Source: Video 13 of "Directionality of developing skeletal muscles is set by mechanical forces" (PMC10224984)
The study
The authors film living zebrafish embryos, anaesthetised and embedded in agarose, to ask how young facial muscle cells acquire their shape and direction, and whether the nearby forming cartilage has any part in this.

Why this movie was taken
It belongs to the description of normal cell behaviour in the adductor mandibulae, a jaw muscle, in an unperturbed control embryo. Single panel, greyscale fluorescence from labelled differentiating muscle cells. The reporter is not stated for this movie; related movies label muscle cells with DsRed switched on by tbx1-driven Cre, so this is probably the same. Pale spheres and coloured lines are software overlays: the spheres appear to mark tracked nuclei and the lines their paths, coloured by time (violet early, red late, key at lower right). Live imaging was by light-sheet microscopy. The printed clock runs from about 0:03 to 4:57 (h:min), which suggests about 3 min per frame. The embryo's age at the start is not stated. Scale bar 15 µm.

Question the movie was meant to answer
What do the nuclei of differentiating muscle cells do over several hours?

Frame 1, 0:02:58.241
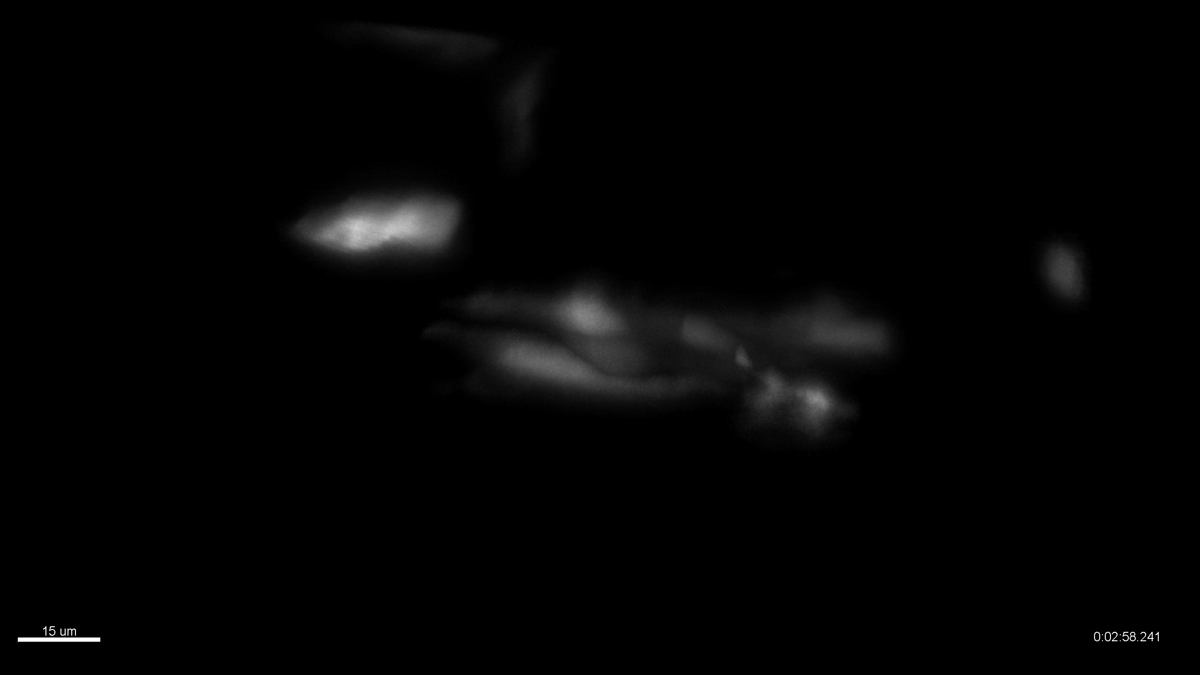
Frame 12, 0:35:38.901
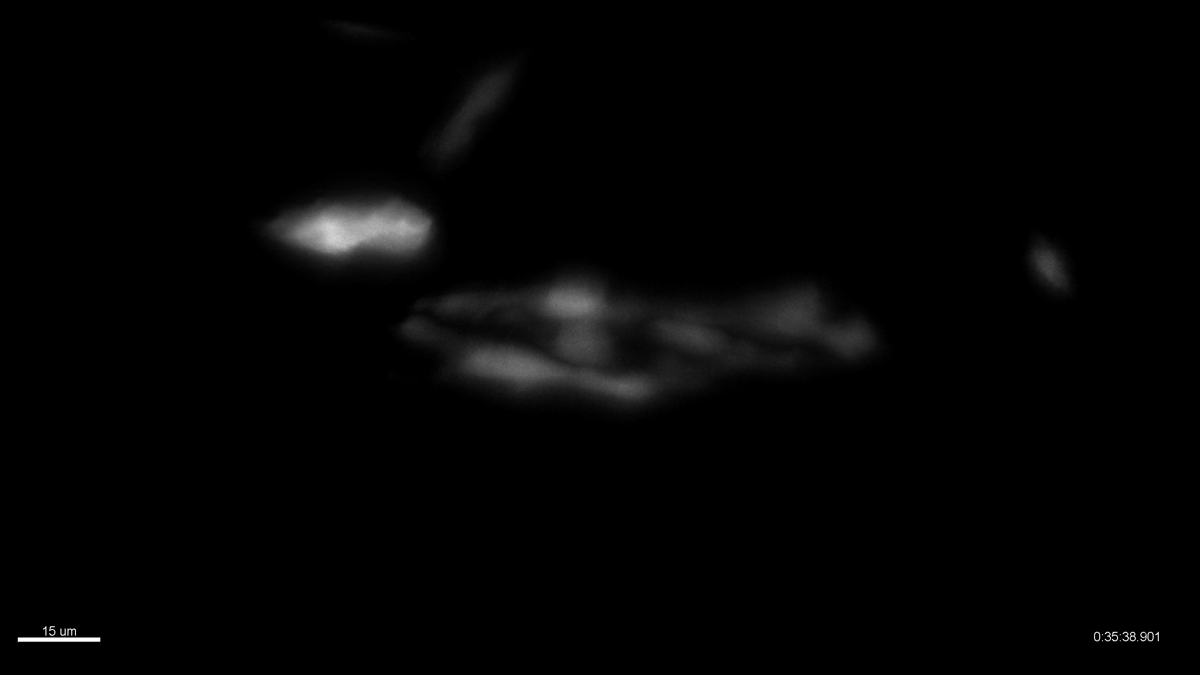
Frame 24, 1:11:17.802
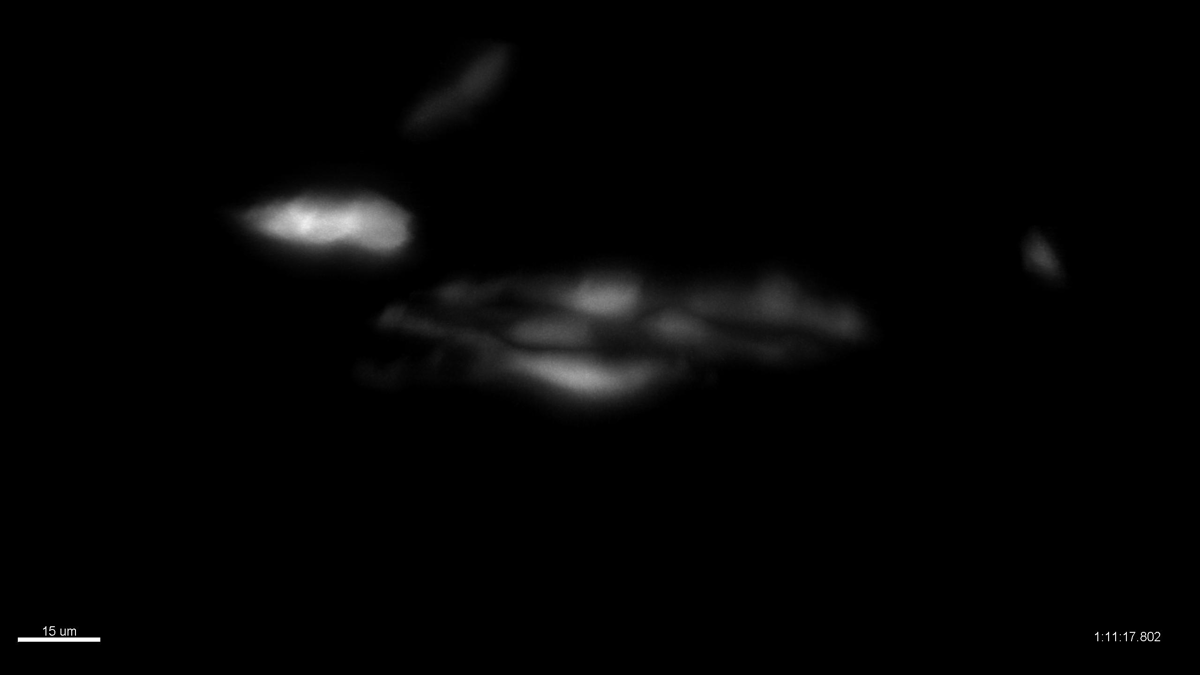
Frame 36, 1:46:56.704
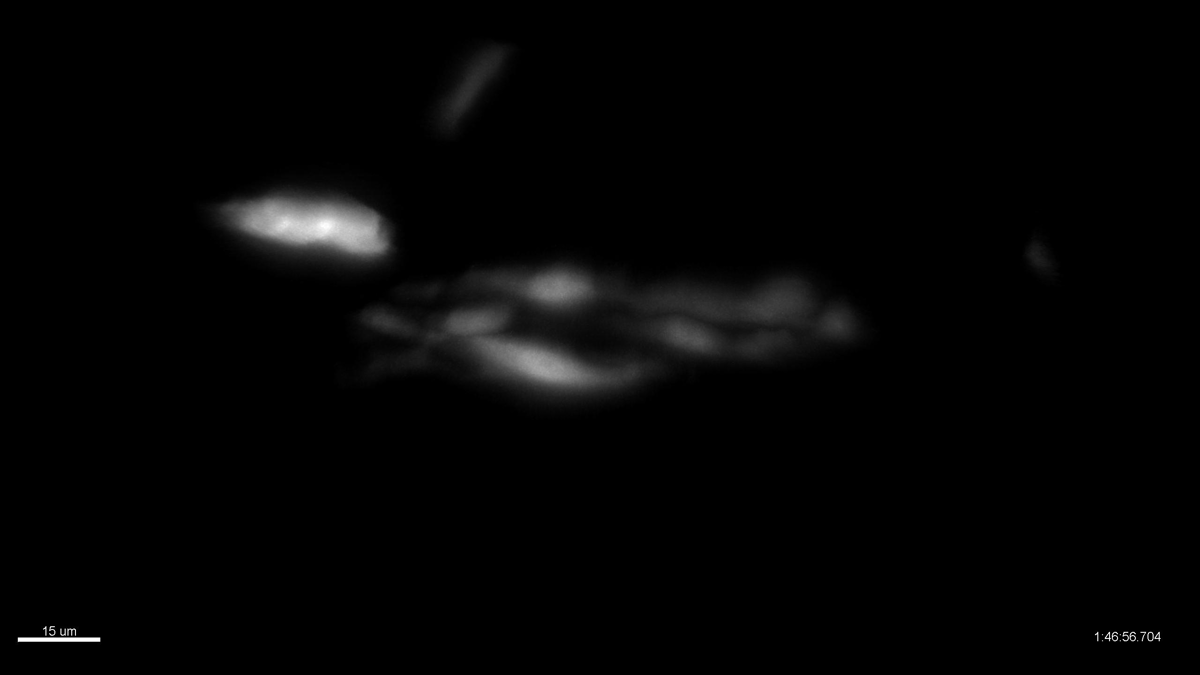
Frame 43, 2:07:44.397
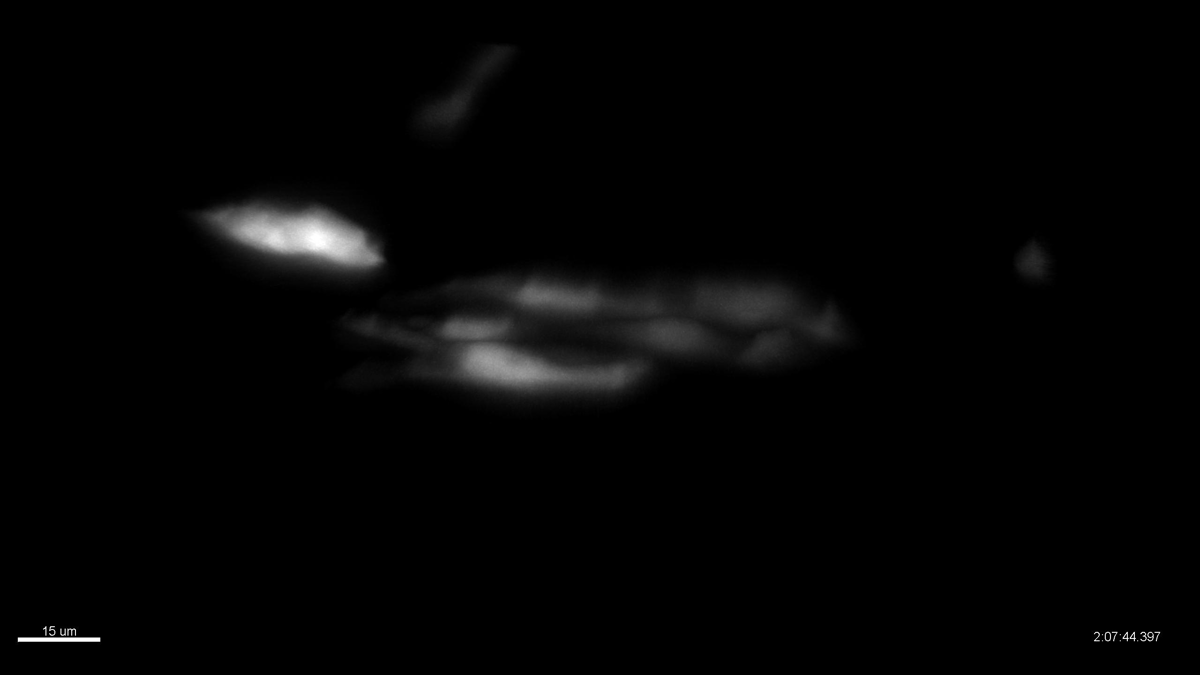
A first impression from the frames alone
In the bundle's own lengthening frame, the lower and upper nuclei move to mid-bundle while the other two spread outward. Seen in frames: the near end moves about 37 µm and the far end about 13 µm in the same direction, so the bundle frame both drifts and stretches. As a fraction of bundle length from the near end (rough eye measurement), the lower swelling goes from about 0.26 to 0.50 and the upper from about 0.34 to 0.46. The central/lens-shaped one goes from about 0.41 to 0.31 and the farthest from about 0.59 to 0.71. The lower nucleus, which looked almost stationary, therefore travelled roughly 20 µm or more against the expected local flow. Established knowledge: in other muscles nuclei first centre and later space out. Inference: the restless back-and-forth may hide a net ordering, with two central and two flanking nuclei, that raw tracks do not show. With only four bodies this could be chance.

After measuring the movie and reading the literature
Four muscle nuclei show no proven sorting
In one zebrafish jaw muscle, four nuclei end up as two central and two outer ones, but one of the outer two was nearer the middle until the last half hour, so four wandering nuclei do not show a sorting rule.

The claim needs other embryos, depth-corrected tracks and marked cell borders. None is available: 0 of 3 other movies opened could test it. What follows rests on four bodies in one embryo.

The reader saw two swellings move to the middle of a lengthening jaw muscle while two spread outward. The end points are right for 4 of 4 bodies: lower 0.26 to 0.49, upper 0.34 to 0.46, lens-shaped 0.36 to 0.28, far 0.58 to 0.70 of bundle length. They also survive checks I expected to break them. Extrapolating the original near tip, shifting it by 25 px, or using outside landmarks leaves all four signs unchanged. A fifth swelling does come to lie ahead of the lower body near the end, but it does not explain the result.

The time course is what fails. The lens body was nearer the middle than at its start, not farther, in 1262 of 1830 well separated frame pairs; its outward run occupies only about the last ten frames. All four bodies behave as claimed in 444 of 1830 pairs. The upper body reached 0.49 at frame 20 and fell back. Lower and upper are nearer the middle when compared with frames 1-10, but against frames 16-36 only in about 60% of pairs, so their inward move was early rather than continuing. Only the far body trends clearly, outward in 1805 of 1830 pairs.

I cannot prove chance. Bootstrap p values run from 0.18 to 0.72, yet that test would miss shifts smaller than 0.17 to 0.42, and the exact pattern has P = 0.08. The sound statement is that joint ordering is not shown.

Two single-body results remain. The lower body slid along its own cell in frames 11-16, visibly and continuously, from about 0.35-0.4 to 0.6 of eye-read cell length, then stayed mostly near 0.5. The far body drifted outward. Neither has been repeated, and no cause was tested.

The source paper describes these tracks as rapid back-and-forth migration and plots them uncorrected in Fig. 4j. Figures 1 and 2 give no nuclear time course. The nearest other paper opened, PMC3859928, describes centring then spacing of nuclei within one multinucleated fibre; the bodies here appear to lie in separate cells, which is inferred. Low interest.

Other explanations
1. Real early movement of one nucleus to the middle of its own cell (lower body), with no rule for the others: about 18%. For: eye-read own-cell fraction 0.34-0.41 in frames 1-11, 0.59-0.65 in frames 16-36, 0.40-0.57 later; frame by frame the main bulge slides along the cell in frames 11-16, so my earlier worry that the track jumped to another swelling is weakened. Against: 1 of 4 bodies; it overshoots; the near boundary is unclear after frame 80.
2. Net ordering of all four: about 9%. For: end points and their robustness to the frame. Against: lens contradicts it in 1262 of 1830 pairs.
3. Changing near tip: about 3% as the whole explanation. A fifth, untracked swelling lies ahead of the lower body and separates at frames 84-88; using its edge as near end puts lower at 0.29. Against: extrapolating the original tip gives 240 px against 232 measured, leaving lower at 0.49.
4. Passive stretch alone: below 1%; departures of 5-25 µm and reversals.

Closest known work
PMC10224984 (source, passages opened): same tracks and the back-and-forth motion; no bundle frame. PMC3859928 (nearest other paper, passages opened): nuclei added by fusion move to the middle of the myotube, later to the periphery, then space out. Same centring-then-spacing idea; differs because those nuclei share one cell. PMC2543113 (passages opened): zebrafish trunk fast muscle cells elongate while mononucleate; no centring in the passages read. Abstract openings only: PMC4270490 and PMC6221937 (positioning in multinucleated muscle), PMC7538155 (diffusion-like nuclear motion in retina). What is left as new: only an unreplicated early shift of one body and a steady outward drift of another.

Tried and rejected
Automatic near ends at low thresholds: contaminated by glow from the neighbouring muscle, replaced by eye-read tips. Near-tip switching as the main explanation: dropped, because extrapolating the first tip gives the same fractions. Track jump of the lower body at frames 11-16: weakened by a check. Bootstrap as proof of chance: too little power. Regression to the mean: fits frame 1 order but cannot be tested with four bodies. Movie 10 axial spread of nuclear signal about 0.22-0.25 near 50-55 hpf: noisy segmentation, no positive control, so not counted. Movies 9 and 14: changing views, dividing or overlapping cells, not tracked.

